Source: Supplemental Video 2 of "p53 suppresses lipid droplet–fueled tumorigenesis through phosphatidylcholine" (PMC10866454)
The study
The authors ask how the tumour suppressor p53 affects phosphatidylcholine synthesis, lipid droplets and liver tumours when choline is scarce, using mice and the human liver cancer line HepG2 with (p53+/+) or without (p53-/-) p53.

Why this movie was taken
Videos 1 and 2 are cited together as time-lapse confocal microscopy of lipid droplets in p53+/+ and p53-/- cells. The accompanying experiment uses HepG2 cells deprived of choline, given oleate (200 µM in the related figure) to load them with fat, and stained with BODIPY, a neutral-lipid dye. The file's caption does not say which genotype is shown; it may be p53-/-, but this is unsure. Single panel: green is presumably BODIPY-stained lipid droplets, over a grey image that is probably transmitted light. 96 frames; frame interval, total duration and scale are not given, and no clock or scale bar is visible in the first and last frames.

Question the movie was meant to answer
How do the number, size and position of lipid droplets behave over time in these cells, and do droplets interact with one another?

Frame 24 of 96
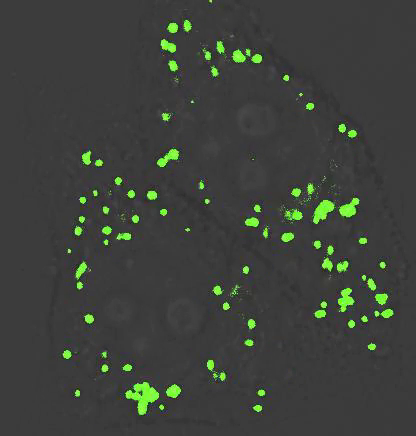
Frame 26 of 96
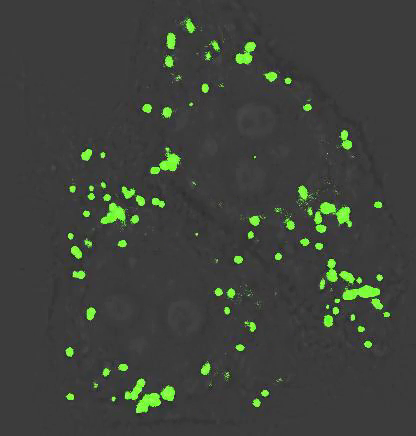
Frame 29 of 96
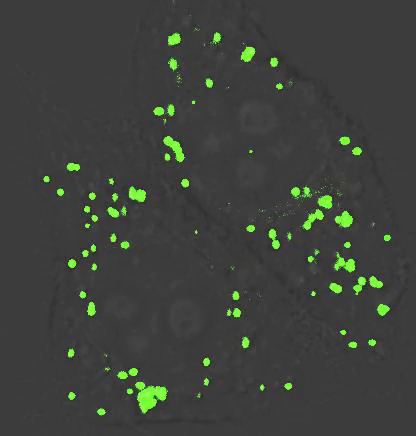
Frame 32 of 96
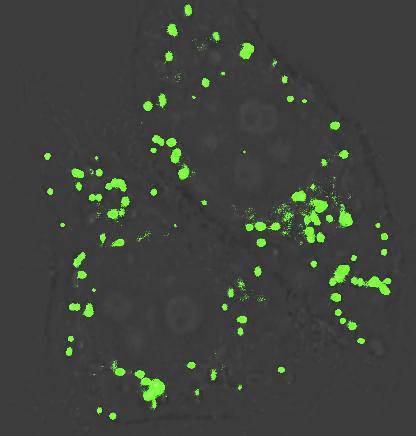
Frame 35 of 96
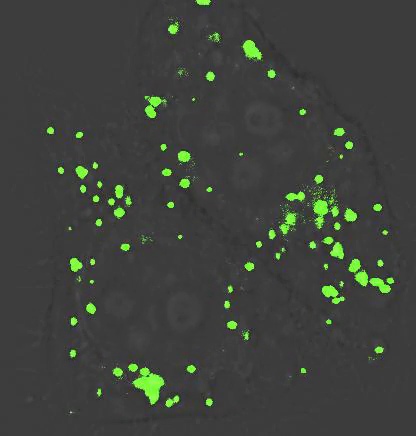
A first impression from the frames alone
A tiny lipid body in the nuclear area stays put while cytoplasmic droplets are still moving, and never visibly grows. Seen: from frame 22 a single tiny BODIPY-positive point lies in the otherwise empty nuclear area. An unstained dark speck lay about there in several earlier frames. Through frames 22-42, when most cytoplasmic droplets move too far to follow, this point shifts only slightly and stays the same small size to the end. Known: oleate-fed hepatoma lines form nuclear droplets that can recruit CCTα and activate phosphatidylcholine synthesis [PMC6349838], the route limited here. Inference: its separate mobility fits a body held in the nucleus better than a free droplet passing over it, but a droplet pinned in thin cytoplasm above or below the nucleus would look the same. The dark speck seems to shift relative to the nucleoli before frame 22, so it may not be the same object.

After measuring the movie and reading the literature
A small fat speck over a cell nucleus
A tiny fat-stained speck over one nucleus is real, but it was probably there from the first frame, wanders independently of the structures inside the nucleus and is no more still than its neighbours by the end, so it is probably an ordinary small fat droplet, in or over the nucleus, of a kind already known in these cells.

The key question, whether this speck lies inside the nucleus, cannot be answered here: there is no z-stack and no marker of the nuclear envelope. The one motion test available came out against anchoring. Over frames 6-21 four of four nucleoli shift together while the speck moves the other way, and later it jitters about three times more than nucleoli do against each other.

What is seen: one tiny stained point over one nucleus, above noise in 75 of 75 frames from 22 on. It does not first appear then. A speck, dark or with a bright core, is present in 16 of 16 frames from 6 to 21 and at frames 1 and 3; dark rim and bright core coincide at 22-25. I read it as one body drifting into focus, with continuity across frames 2, 4 and 5 inferred.

It is not specially still. Its median step falls from about 4 to under 2 pixels per frame, while cytoplasmic droplets, measured in a way that underestimates their motion, fall from 8.5 to 1.9. It is quieter early only. Late, 17 of 22 comparator tracks move less than it does, and another tiny spot at the nuclear edge, followed back to frame 22, is stiller.

'Never grows' is also not right as displayed: the footprint rises about threefold to frame 59-75, then levels off. The single comparator covering that whole period rises less, from about 10 to 14 pixels. Focus and saturation could account for this, so growth is not shown.

My best explanation is a small lipid droplet, inside the nucleus at about 55%. For it: the section looks mid-nuclear, and tiny points occur in 3 of 4 nuclei across the two films. Against it: the independent motion, the mobility shared with the cytoplasm, and its passing over a nucleolus while out of focus. A droplet in thin cytoplasm over the nucleus remains about 33%. CCTα, phosphatidylcholine synthesis and p53 were not tested.

The passages I read in the paper do not mention nuclear droplets, but Figs 4D, 4H, S8A and S9C show bodies in nuclear areas. In S9C they persist while cytoplasmic droplets thin out, an unquantified lead.

The nearest paper I opened, PMC5268491, already reports droplets inside DAPI-stained nuclei of oleate-fed HepG2. What is left as new is a live track of one unlocalised speck, so I score it low. Z-sections with a lamin marker would decide.

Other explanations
1. Cytoplasmic droplet in the thin layer above or below the nucleus (about 33%). For: moves independently of 4 of 4 nucleoli; overlies one while defocused; mobility equals cytoplasmic droplets late. Against: seen in what looks like a mid-nuclear section and confined to the nuclear disc for 91 frames; much smaller than most droplets.
2. Cytoplasmic droplet in a type II nuclear infolding (part of the 55%, not resolvable here; the opened study separates the kinds by EM). Against: large early excursions fit an anchored fold poorly.
3. Non-lipid granule or debris carrying signal (about 10%). For: tiny, very dark in transmitted light, weak green at first. Against: strongly green later.
4. Dust or compression artefact (<2%). Against: moves more than 20 px, far above noise, similar points in Video 1.
Separate question, two objects rather than one (about 10%): gaps at frames 2, 4, 5 and up to 3 bright points in some frames allow it; against, bright core on the dark speck at 6, 8, 9, 16 and dark rim plus core at 22-25.

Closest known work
Nearest, PMC5268491 (opened in passages): oleate raises number and size of nuclear droplets in HepG2; BODIPY 493/503, DAPI, z-stacks. Same line, lipid and dye; differs in fixed cells, complete medium, no p53 change. Left as new: only a live track of one unlocalised speck.
PMC6349838 (opened in passages): nuclear droplets in Huh7, reduced by MTP inhibitors also in HepG2; live imaging of a droplet released into the nucleoplasm; CCTα recruitment. Differs: membrane markers, no choline deprivation.
PMC10166788 (opened in passages): CEPT1 knockout, with less PC synthesis, gives more nuclear droplets in U2OS.
PMC11077042 (opened in passages): Caco2 nuclear droplets; authors could not capture their formation live.
PMC10133345 (opened in passages): EM of liver biopsies separates nucleoplasmic droplets from those in nuclear infoldings.
PMC7266991 (search abstract only): CCTα and Lipin1 on nuclear droplets in U2OS.

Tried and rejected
First speck tracker lost the object and was discarded; replaced by hand seeds for frames 1-25 and automatic tracking after. The single-nucleolus track drifted slightly, so four nucleoli were retracked (lowest template correlation 0.95-0.97); the a check nucleus-corrected steps use the older track, but raw steps (4.1, 3.1, 2.4, 1.8) agree. Green area is limited to multiples of 4 px by chroma subsampling, so luminance area was used. Checks returned nothing; comparator runs crashed in checks and were completed in a check. There the speck itself could be followed back only to frame 59 with the 6 px link limit, several tracks merge or switch droplets, and only one comparator reaches frame 22. True growth and special immobility were tested and are not supported. Four Video 1 points did not enlarge between frames 30-33 and 92. Genotype of either file not established.

